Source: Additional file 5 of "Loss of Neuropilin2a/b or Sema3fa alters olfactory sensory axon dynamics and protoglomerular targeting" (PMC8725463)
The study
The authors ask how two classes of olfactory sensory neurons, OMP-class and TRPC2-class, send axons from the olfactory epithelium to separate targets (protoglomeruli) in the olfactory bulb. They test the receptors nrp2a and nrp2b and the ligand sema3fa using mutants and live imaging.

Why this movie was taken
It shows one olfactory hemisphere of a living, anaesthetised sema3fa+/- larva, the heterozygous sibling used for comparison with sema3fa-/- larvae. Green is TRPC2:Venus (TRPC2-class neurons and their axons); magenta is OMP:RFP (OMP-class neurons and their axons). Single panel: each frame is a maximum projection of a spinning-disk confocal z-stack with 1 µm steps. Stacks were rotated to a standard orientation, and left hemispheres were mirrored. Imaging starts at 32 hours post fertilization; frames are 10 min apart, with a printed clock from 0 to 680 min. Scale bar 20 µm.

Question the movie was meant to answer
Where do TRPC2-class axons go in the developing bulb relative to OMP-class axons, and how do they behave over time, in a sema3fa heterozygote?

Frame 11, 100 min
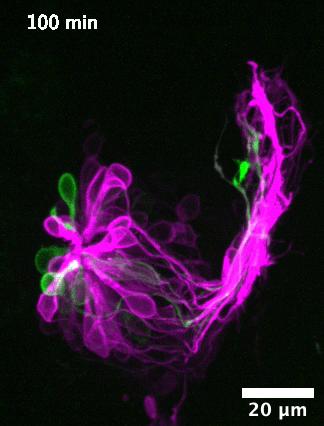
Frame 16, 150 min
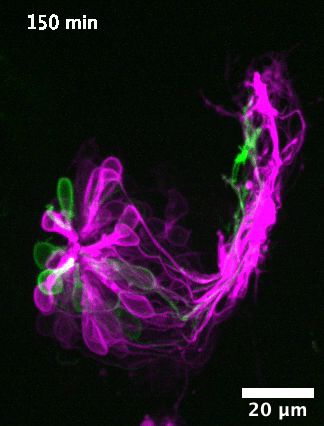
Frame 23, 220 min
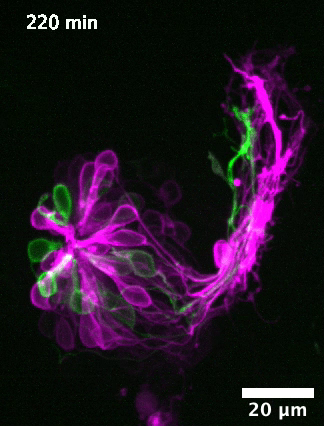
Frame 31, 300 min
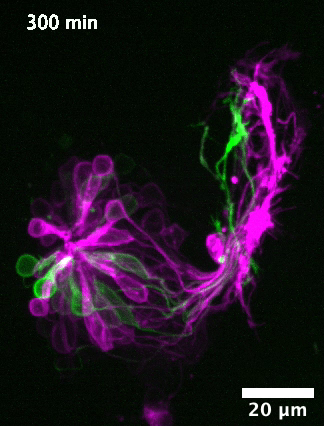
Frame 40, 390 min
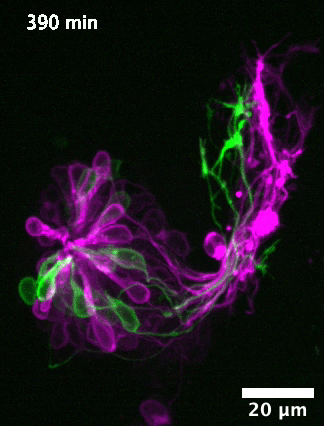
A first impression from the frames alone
A TRPC2 axonal swelling retreats in the trunk while a TRPC2 soma fragments. Seen: a strongly labelled TRPC2 soma loses its outline at 250 min, and bright TRPC2 signal appears in the trunk beside the OMP body by the same frame. That signal is a streak at 270 min, a compact spot nearer the epithelium at 290-300 min, and absent by 310 min. Inference: if both belong to one cell, the axon is drawing back as a compact bulb while the soma dies, rather than beading in place. That would show how a dying olfactory neuron vacates the shared trunk. Alternative: the swelling is the stalled growth cone of the follower that sprouts above the OMP body at 300 min, so its disappearance is renewed advance, not loss.

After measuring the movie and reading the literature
A dying smell neuron's axon breaks up
When one young smell neuron in a live zebrafish larva dies, an axon thought to be its own breaks within about an hour into bright pieces that shorten, round up and vanish, as the authors themselves noted for this movie.

The decisive test, tracing the swelling to the dying soma through the z-stack, cannot be run on this projection, and my image-subtraction attempt lost the lane near the rosette. What follows concerns one death here and one in another movie.

In this sema3fa heterozygote, a bright TRPC2-class neuron at the rosette edge is intact at 240 min, lobed at 250 and scattered into blebs at 260, while a neighbouring process beads. Its thresholded signal falls from about 600 pixels to none by 290 min.

The trunk swelling is real. Bright signal appears from 240-250 min, is a streak 7.3 µm long at 270, shortens to 2.7 µm at 290 and 2.0 µm at 300, and is gone at 310. A thin TRPC2 lane leading into that place loses contrast over 250-280 min and does not recover, while two control lanes and the magenta on the same path persist. The lane fades from the soma side first. Assigning lane and swelling to this soma is an inference from timing and position.

The first reader proposed a bulb drawing back rather than beading. That is partly right. The lit piece's distal end retreats by about 7.5 µm in 50 min and its centroid moves 6.6 µm toward the epithelium. However, a second piece lies on the same path, the stretch between them dims, and the lane toward the soma has gone. Break-up, with one detached piece shortening and rounding, fits better than withdrawal of one intact axon. The follower alternative fails because its growth cone and the spot are both visible at 300 min.

Additional file 4 shows a like event from 510 min: soma and growth cone round up in the same 10 min step, then blebs, beads and terminal balls appear. It also warns that a living axon can carry a round bright tip. No such death was noticed by eye in any frame of Additional files 3 and 6.

The paper reports this: occasional apoptosis of individual neurons with subsequent fragmentation of their axons, citing Additional files 4 and 5, the latter being this movie. Fig. 6 and Additional file 7 do not show it. Beading then fragmentation is known for cut zebrafish lateral line axons. What is left is the time course in one cell. That axon change might lead soma change rests on one frame in one event and is not supported by the second. Cause and clearance are untested. I score it low.

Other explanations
1. The axon withdraws as one compact bulb rather than beading (first reader). About 9%. For: distal end retreats about 7.5 µm in 50 min, net centroid shift 6.6 µm. Against: a second piece on the path, a dimmed gap between them, and the lane toward the soma gone by 270-280 min, leaving no visible axon to withdraw into. A weaker form, that a detached piece shrinks toward the epithelium, is part of the best explanation.
2. Stalled growth cone of the follower axon. About 2%. At 300 min the follower's growth cone (about x 215, y 225) and the spot (222, 259) are both visible and separate. A projection cannot fully exclude a swelling on the follower's shaft.
3. Swelling or retraction in an unrelated living axon. About 3%. For: living axons can carry round bright tips; brightening starts at 240 min. Against: simultaneous, lasting lane loss.
4. Imaging artefact. About 1%. Against: drift small, magenta on the lane unchanged as green falls, signal spans several frames.
5. Uptake of the spot by the adjacent OMP:RFP-positive round cell. Not testable in a projection; it would be a clearance step within the best explanation.

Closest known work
PMC8725463, the source (opened): nearest; the same event in the same movie, named apoptosis then axon fragmentation. Left over: piece-by-piece timing and shortening in one cell.
Dynes and Ngai, the paper's reference 11 (not opened; not found): cited by the source as describing OSN death with axon fracturing.
PMC3780720 (passages opened): cut zebrafish lateral line axons bead, then fragment, sometimes synchronously and often distal first, and are cleared by leukocytes. Same morphology; injury, different nerve. Here the soma side fades first.
PMC4109997 (abstract only): drug-induced death of zebrafish cranial sensory neurons with axon degeneration; induced, later stage.
PMC5637265 (passages opened): protoglomerular targeting; the searched passages show no axon degeneration.

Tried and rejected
Single moving bulb: tested by kymograph at 3 widths and 4 thresholds. Result mixed: the distal end does retreat, but separate pieces and prior lane loss argue against one bulb.
Follower growth cone: separate object at 300 min.
First kymograph start region: possible misregistration, so replaced by ridge contrast with side background and two control lanes.
Tracing the lost lane to the soma by pre-minus-post image: clear from about (140, 240) to the trunk, lost nearer the rosette, so the test failed to close the link.
Automatic soma area in Additional file 4: usable to frame 53; later it picks other cells or small debris.
Loop at the trunk top at 210-270 min as the dying axon's own tip: not assignable.

